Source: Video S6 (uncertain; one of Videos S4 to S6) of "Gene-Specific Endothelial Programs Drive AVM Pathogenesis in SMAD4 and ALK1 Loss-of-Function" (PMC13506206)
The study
The authors deplete SMAD4 or ALK1, two BMP pathway genes mutated in hereditary hemorrhagic telangiectasia, in human umbilical vein endothelial cells (HUVECs) by siRNA, expose the monolayers to laminar flow, and study the cells' responses.

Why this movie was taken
It is one of three two-colour mosaic cocultures (Videos S4 to S6), modelling tissue in which only some cells have lost the gene. Control-siRNA cells carry CellTracker Green (green). The second population carries CellTracker Red (shown magenta) and was mixed in at 1:1. The file has no caption, so its treatment is unsure: siALK1 is most likely, but siSMAD4 or control siRNA is possible. The dyes mark which population a cell belongs to; they do not report signalling. Single panel, 3×3 stitched tiles, one frame every 7.5 min, clock 00:00 to 62:23 hours. The shear stress is probably 0.6 Pa. Neither flow direction nor a scale bar is marked in the frames.

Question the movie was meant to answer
How do the two populations move relative to the flow over time, and does the treatment of one affect the other?

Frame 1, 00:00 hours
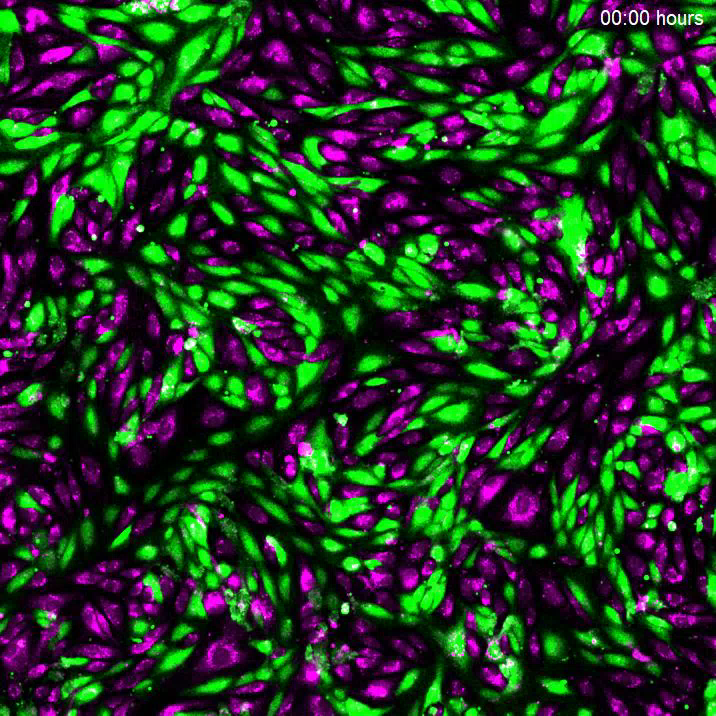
This is an endothelial monolayer, the cell sheet that lines vessels, rebuilt as a mosaic: control HUVECs carrying CellTracker Green share the sheet with a CellTracker Red population that has probably lost ALK1, though SMAD4 knockdown or a second control is possible. Endothelial cells sense shear through junctional complexes, cilia and other mechanosensors. In other work, they respond by remodelling actin, elongating and polarising along the flow axis, and often migrating against it. ALK1, activated by BMP9/10, signals through SMAD1/5 and SMAD4, and flow enhances that signalling; its loss is known to disturb polarity and migration. Because neighbours are coupled through VE-cadherin junctions, the mosaic asks whether each cell follows its own genotype or is steered by the cells around it.

At the start, the sheet looks near-confluent and well mixed, with both populations interleaved singly and in small clusters. Many cells are already spindle-shaped, but they line up only with local neighbours, in streams and swirls pointing different ways. This order probably comes from crowding, since no common flow axis is evident. Dark seams between cells are probably thin, dye-poor margins rather than gaps. Rounded bodies and bright clumps suggest some dying or loosely attached cells. Direction of movement cannot yet be judged.

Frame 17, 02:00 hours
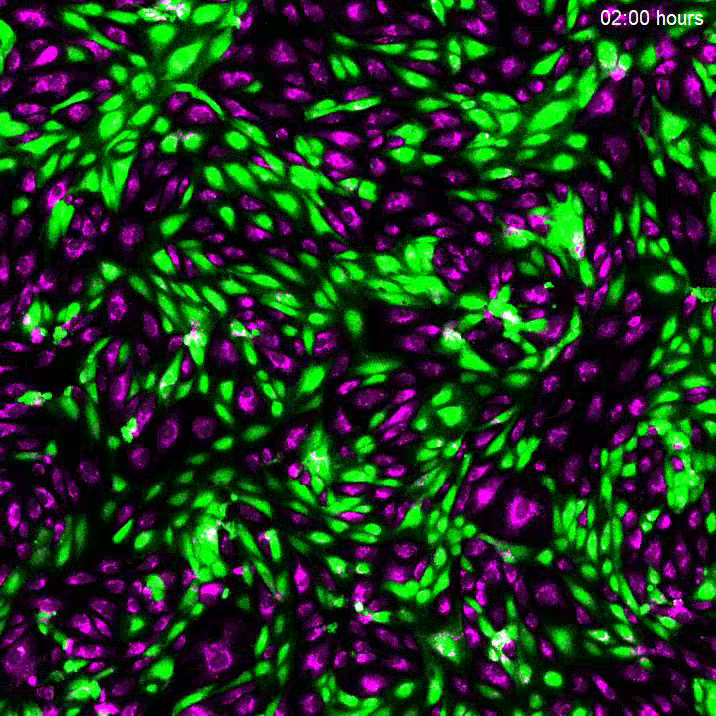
The monolayer now seems to be meeting flow, but it has not yet organised along a flow axis. Many small particles and rounded bodies vanish between about 00:38 and 01:00, including a bright CellTracker Red body above a control cell near the centre. This fits shear starting then and washing off dead or weakly held cells, as the first note suspected, although a medium change would do the same. Some clumps stay attached.

Over the second hour, many cells of both populations become shorter and plumper, and the dark seams around them widen in places. Endothelial cells probably reorganise actin and adhesions at this stage, pulling in their thick cell bodies while thin margins may still hold the junctions. The dyes cannot exclude small gaps. Neighbours shuffle locally and some swirls loosen, yet landmarks such as the very large CellTracker Red cells barely move. Neither population shows a shared direction or a clear lead.

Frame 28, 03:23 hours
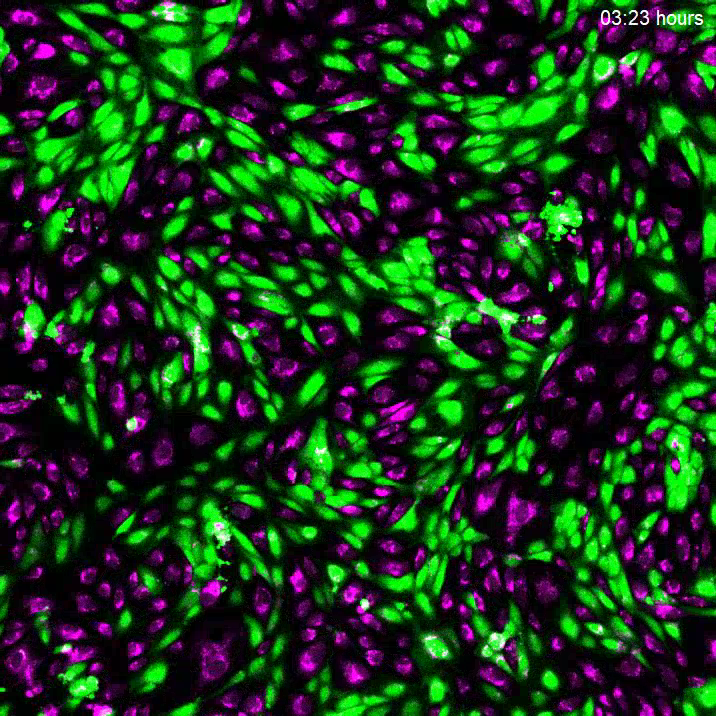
A few control cells are giving way while the sheet around them stays coupled. The clearest is a large, widely spread control cell right of centre in the upper half, which holds its shape until about 02:53. By 03:08 it has pulled in its skirt, leaving a dark space on one side, and by 03:23 it is a compact, lobed and blebbed mass with only specks where its lower part had spread. Collapse this fast suggests actomyosin contraction and blebbing, as in apoptosis, though abrupt detachment under shear is possible. Similar ragged fragments appear on control cells in the bright cluster just below it, and at lower left. Their trails point different ways, so they probably mark retraction rather than flow direction. This is no evidence that control cells die more, since their bright dye makes fragments easier to see.

Surviving cells of both populations keep shuffling locally, and most still have compact bodies. The large CellTracker Red cell right of centre, in the lower half, becomes smaller and more angular, perhaps by contracting. No shared axis or drift separates the populations yet.

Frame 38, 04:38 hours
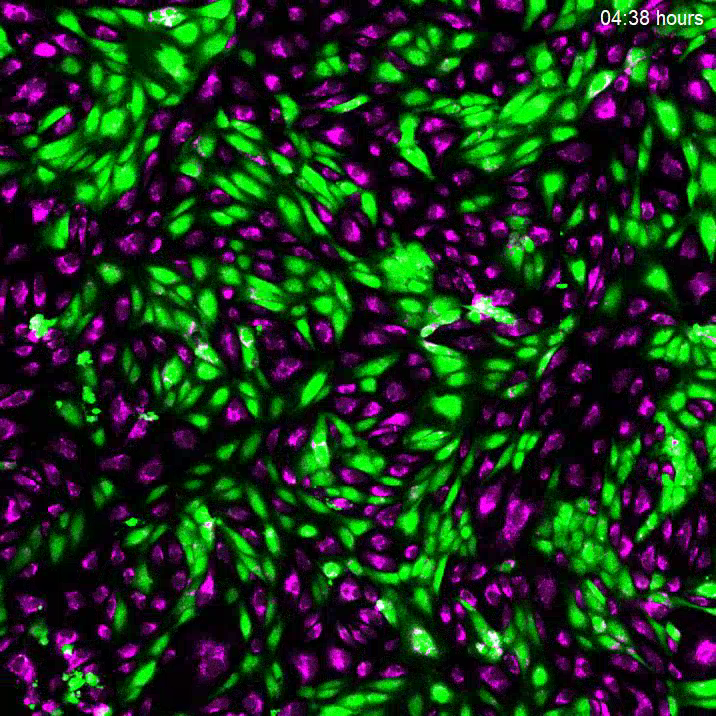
The monolayer is clearing dying cells and closing over the places they leave, while its CellTracker Red cells begin to drift left. The collapsed control cell right of centre breaks into scattered fragments by 03:38, leaves only specks by 04:00, and is almost gone by 04:15. Such stepwise fragmentation favours apoptosis over simple detachment, with flow or neighbouring cells probably removing the pieces. CellTracker Red and control cells now lie around and within its former territory, so both populations seem able to reseal the sheet, probably by spreading and crawling, though dye-poor areas could hide small gaps.

Other fragments are cleared at lower left, but clumps near the lower left corner persist and disperse, and new ones appear above them. A control cell at the upper left edge carries ragged specks at 03:23 yet is smooth and intact by 04:38, so specks on a cell need not mean that it is dying.

Large landmark cells barely shift and no common cell axis has formed. Even so, about two-thirds of tracked CellTracker Red cells move left, against just over half of control cells, and on average they advance about twice as fast. Directional sensing may therefore be emerging first in that population, although each path is still mostly local wandering.

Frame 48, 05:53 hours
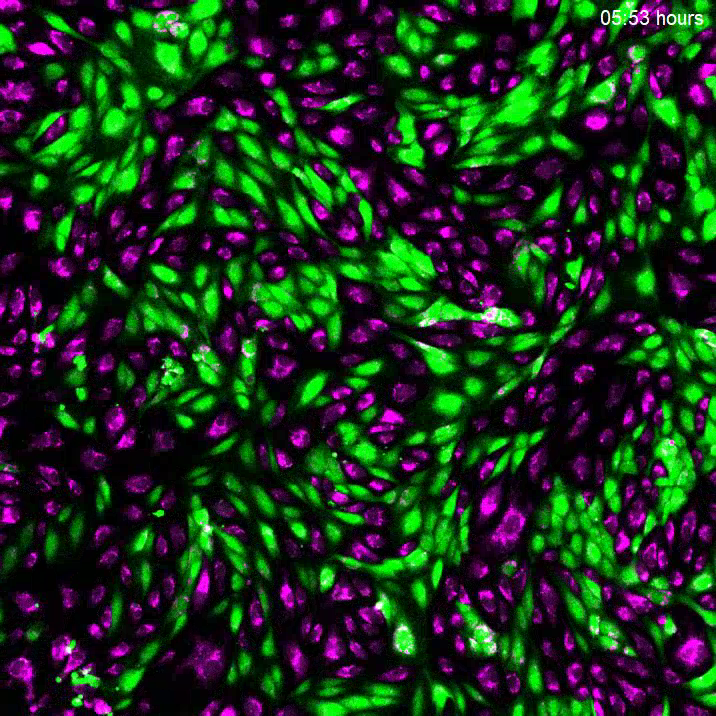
About five hours after the presumed flow onset, the monolayer is still renewing itself locally, and its leftward bias is carried mainly by CellTracker Red cells. A bright control body just below the centre becomes compact and ragged by about 05:15, lingers until 05:38, and is gone by 05:53 except for a few specks, with cells of both populations around the site. A second control cell, left of centre, stays largely coherent until then but is a cluster of lobes by 05:53. Both resemble the earlier apoptosis-like collapse, though dye cannot prove caspase activation.

Other control cells are spreading. A dark space beside the large cell at upper left fills with faint control signal, consistent with a thin lamella extending over it. Near the centre, a bright mixed-dye clump shrinks onto control cells; neighbours may be engulfing debris, but overlap could look the same.

Individual paths still differ widely and large landmarks hold position. On average, however, CellTracker Red cells again drift left about twice as fast as control cells beside them. This could reflect their knockdown, the dye or a difference in adhesion; with the treatment unknown, the movie cannot say which.

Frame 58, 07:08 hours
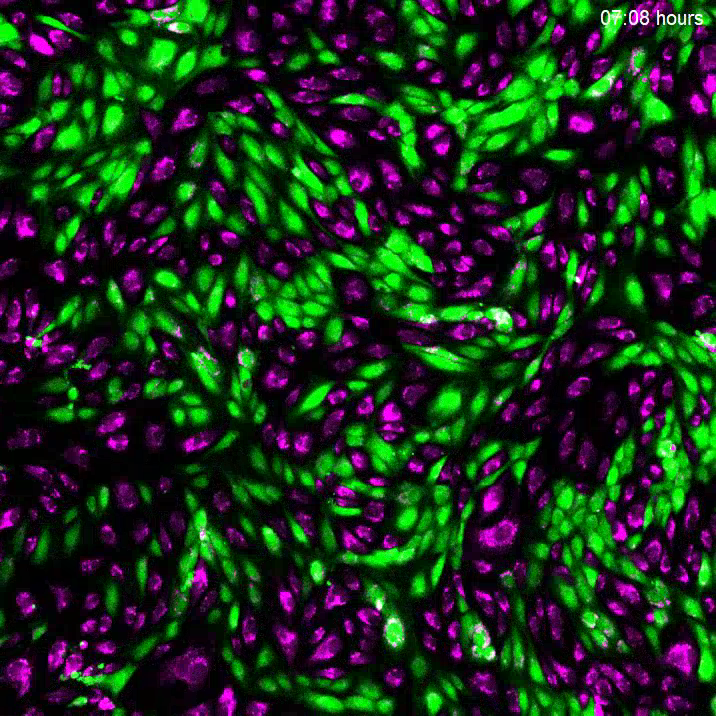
The monolayer finishes clearing another dying cell, while survivors lengthen in separate local streams and drift increasingly left. The lobed control cell left of centre remains as bright fragments until about 06:15, then largely disappears by 06:30. Intact cells of both populations surround its former place, so the collapse noted earlier again ended in removal, by flow or by neighbours. Debris persists at lower left.

Right of centre, in the upper half, a bright, notched control cell that might have been mistaken for a dying one instead draws out into a slim spindle. Nearby, a fan of control cells narrows into near-parallel bodies. This probably reflects renewed actin and adhesion remodelling after the earlier compaction, although crowding could also squeeze them.

These axes differ between neighbourhoods, so the shared element is direction of travel rather than shape. About 69% of tracked CellTracker Red cells and 61% of control cells now move left, and the CellTracker Red cells remain ahead on average. Even the very large CellTracker Red cell at lower left starts to shift that way, by a fraction of its length.

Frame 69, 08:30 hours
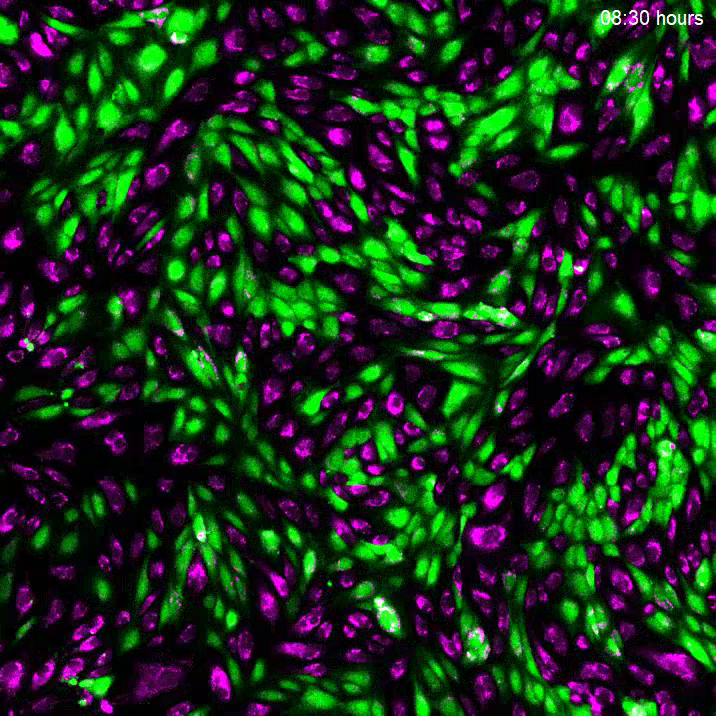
Control cells are catching up, so the leftward bias now belongs to both populations. At lower left, a control cell pulls in the long tail that pointed up and right, becoming more compact as its body advances left, probably through rear contraction and adhesion release. Nearby, the very large CellTracker Red cell, once a fixed landmark, also shifts left. Several large cells of both populations move the same way at upper left and upper right, while bright debris markers stay nearly still, so this is not simply stage drift. Other neighbours hold position or differ: about two-thirds of each population moves left, and the gap between them is too small to resolve in this interval. Without a known flow axis it cannot be called upstream migration.

Right of centre, a loose group of small control cells draws into short, side-by-side bodies, while a broad control cell keeps its faint skirt, probably a thin lamella, as its centre moves left. Near the lower right corner, a large CellTracker Red cell stretches out. Elongation therefore occurs in both populations, but local axes still disagree.

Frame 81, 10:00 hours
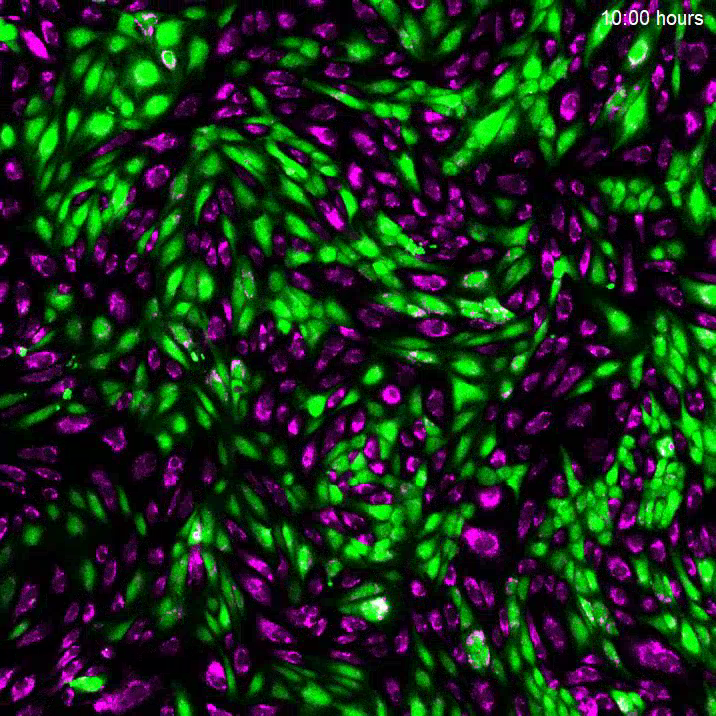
Both populations keep a steady leftward bias, although cell shape has not followed. The very large CellTracker Red cell at lower left narrows and advances well past its old position, the large one at lower right shifts left, and several control cells at upper left move left and slightly down. Debris on a control cell at far right holds position, so this is active crawling, probably with front adhesions forming as rear ones release. Other large cells barely move. CellTracker Red cells are slightly ahead on average, but the gap is within the scatter of this interval.

At upper left, control cells in the arched stream slim into spindles, and a round control cell below it becomes oval. Their axes still fan apart, and toward the right many control cells even stand across the direction of travel, so lengthening probably follows local packing more than flow.

Left of centre, a control cell that has carried bright fragments since about 05:23 slides away by 09:30 and leaves them behind, so they are probably attached to the substrate. Fresh fragments do appear beside a bright control cell near the centre, suggesting that occasional blebbing or death continues. A control cell at upper right becomes compact within a mixed-dye rim, perhaps from attached or engulfed debris.

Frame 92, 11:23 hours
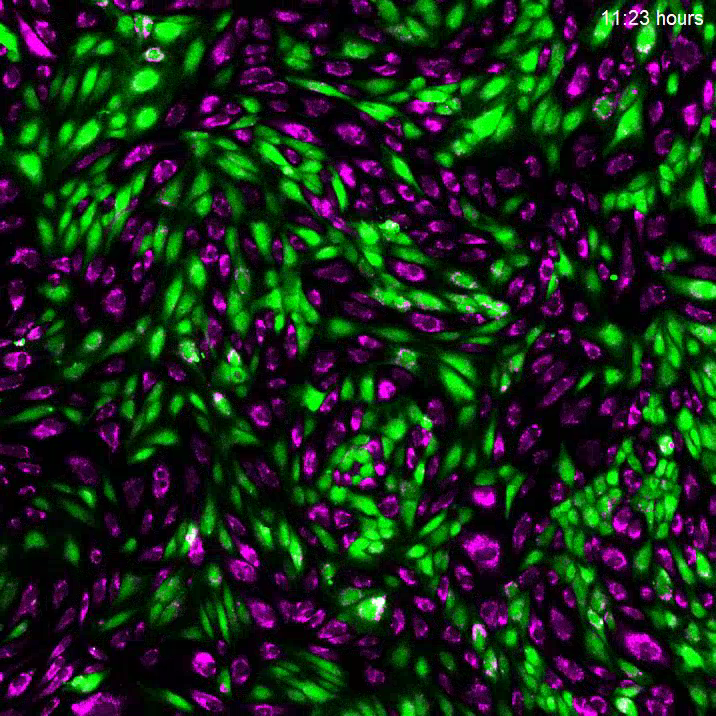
Both populations keep crawling left, so the directional bias from the last two notes persists while the cells themselves still do not share an axis. At upper left, control cells move left and slightly down, and the leading spindle broadens into a plump wedge as it travels most of a cell length. It is probably spreading at the front while drawing in its tail, so migration here does not require elongation. A CellTracker Red cell beside the arched stream goes the same way, yet one just below it shifts slightly right. The very large CellTracker Red cell at lower left and the large one at lower right also continue left. CellTracker Red cells are modestly ahead of the control cells around them, with wide overlap.

Shape remains reversible: the slim control spindle right of centre shortens, and control cells at lower right become more cobblestone-like. Such plasticity suggests that local packing and adhesion turnover still dominate cell form.

Near the centre, the fragments first noted at 10:00 largely disperse, leaving one bright mixed-dye clump, consistent with continued clearance.

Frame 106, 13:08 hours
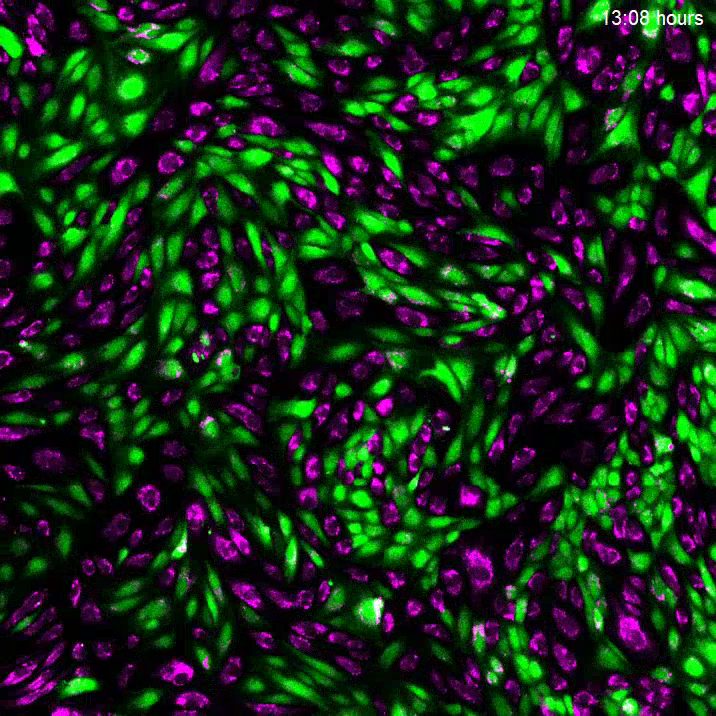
Both populations keep crawling left at variable speeds, with front extension and rear release probably cycling independently from cell to cell. At upper left, several control cells travel left and slightly down; at lower left, CellTracker Red cells move left too. The mixed-dye clump below centre hardly moves, again arguing against stage drift. Beside the arched stream, one CellTracker Red cell advances left while its former neighbour stays nearly still, so even adjacent cells of the same population part company. About three-quarters of each population now moves left; CellTracker Red cells are only slightly faster on average.

Just left of the central swirl, a control cell broadens into a left-pointing wedge, while another above the swirl becomes forked, suggesting protrusion without elongation along a shared axis. Streams remain locally arranged.

Left of centre, a control cell crawls off the rounded control-dye fragments, and CellTracker Red signal borders them from about 12:15. A living neighbour may be engulfing dying-cell debris across the mosaic. The fragments have not moved as one cell replaced another, however, which fits debris stuck to the substrate and simple overlap at least as well.

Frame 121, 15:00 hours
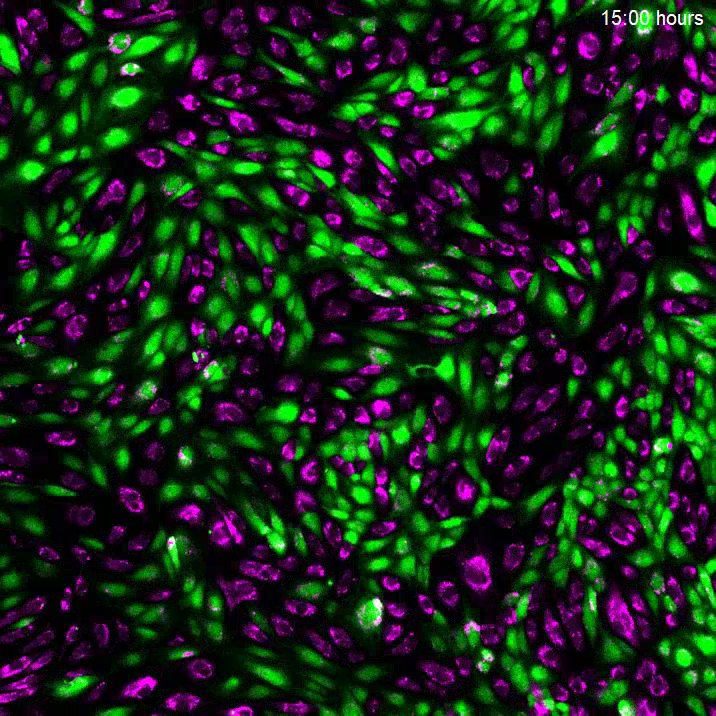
Both populations keep crawling left, cells at lower left begin turning onto the direction of travel, and one CellTracker Red cell may divide. In the column beneath the arched stream, a CellTracker Red cell that was a single ring-like body around 13:00 shows two close halves with a dark cleft between them by about 13:50, and these remain separate. This fits a division, but no rounded metaphase stage is clear and two overlapping neighbours parting would look alike.

At lower left, cells that had stood upright or oblique tilt toward a left-right axis during this interval, in the region where leftward crawling is among the fastest. Migration may therefore be organising cell shape there first.

At upper left, control cells travel left and slightly down. Of the two large CellTracker Red cells below them, one moves left while the other turns mainly downward, so adjacent cells still steer individually. The mixed-dye clump below centre and the large CellTracker Red cell to its right barely move.

Above the central swirl, the forked control cell becomes compact, and its left arm thins into a long process, perhaps through collapse of a lamella around persistent adhesions. CellTracker Red signal still borders the control fragments left of centre. Neither population clearly leads in this interval.

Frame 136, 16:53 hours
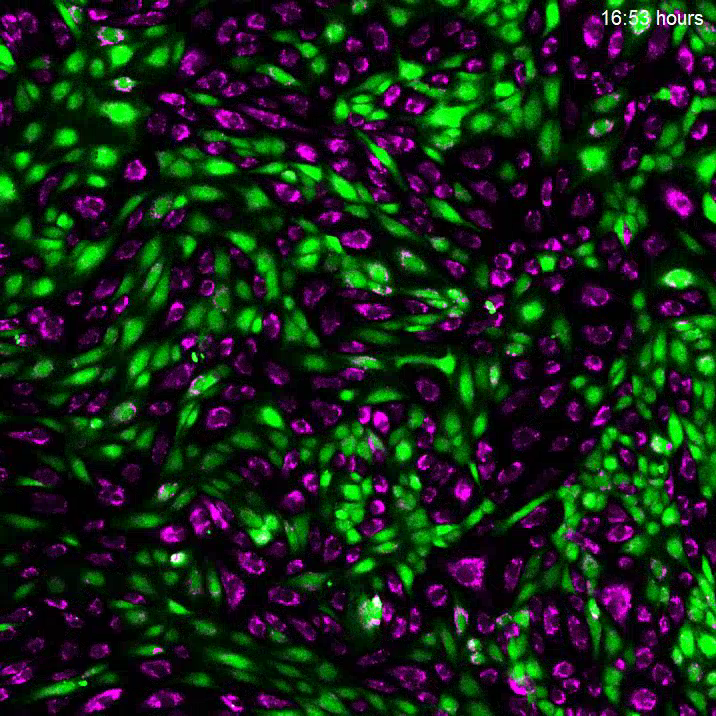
Both populations are still crawling left, and this interval shows how some cells change shape as they do it. Above the central swirl, the control cell's thin left-hand process thickens into a long, broad arm. The last note's collapsed lamella therefore now looks more like a process being refilled with cytoplasm, perhaps as a new leading protrusion.

At right, two large CellTracker Red cells, one in the upper half and one near the lower corner, give up their elongated forms and become plumper while shifting left, probably by releasing their rear adhesions. In contrast, control cells below and right of centre stretch into a slender diagonal spindle. Elongation thus remains reversible and local.

Right of centre, the tip of a control stream moves left, leaving a bright debris clump nearly in place, so this is migration rather than drift. Control fragments left of centre persist, but their CellTracker Red border is less clear, leaving engulfment unresolved. At upper left, both populations move left and down. CellTracker Red cells advance a little faster on average than their control neighbours.

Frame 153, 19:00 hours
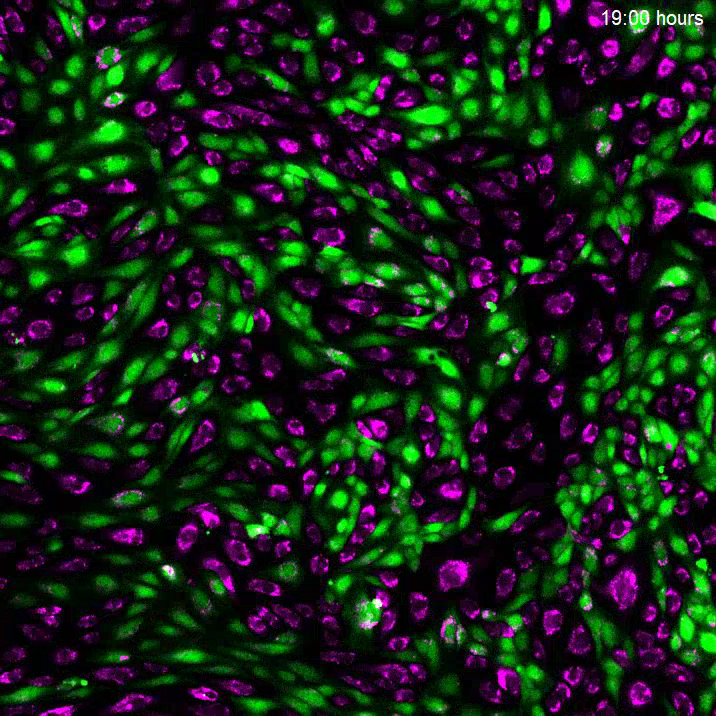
Both populations still crawl left, and on the left side of the sheet their migration is now accompanied by elongation in the direction of travel. Alignment is strongest at lower left, where cells of both populations also crawl fastest. At upper left, two CellTracker Red cells below the large control cell, rounded at 16:53, draw out along a nearly left-right axis as they move left, and the control cell itself tilts and lengthens. This could be early alignment, with protrusion outpacing rear release. At right, where control cells advance slowly, many still stand across the direction of travel. CellTracker Red cells keep a small average lead.

Rear release is clearest below and right of centre, where the slender diagonal control spindle withdraws its long right-hand tail and becomes a short body. Above the central swirl, the forked control cell also pulls in its left arm without its body following, so the last note's leading protrusion did not hold.

At upper left, CellTracker Red puncta travel down with a control cell, suggesting attached or engulfed debris rather than chance overlap. CellTracker Red signal again borders the control fragments left of centre, keeping engulfment plausible there.

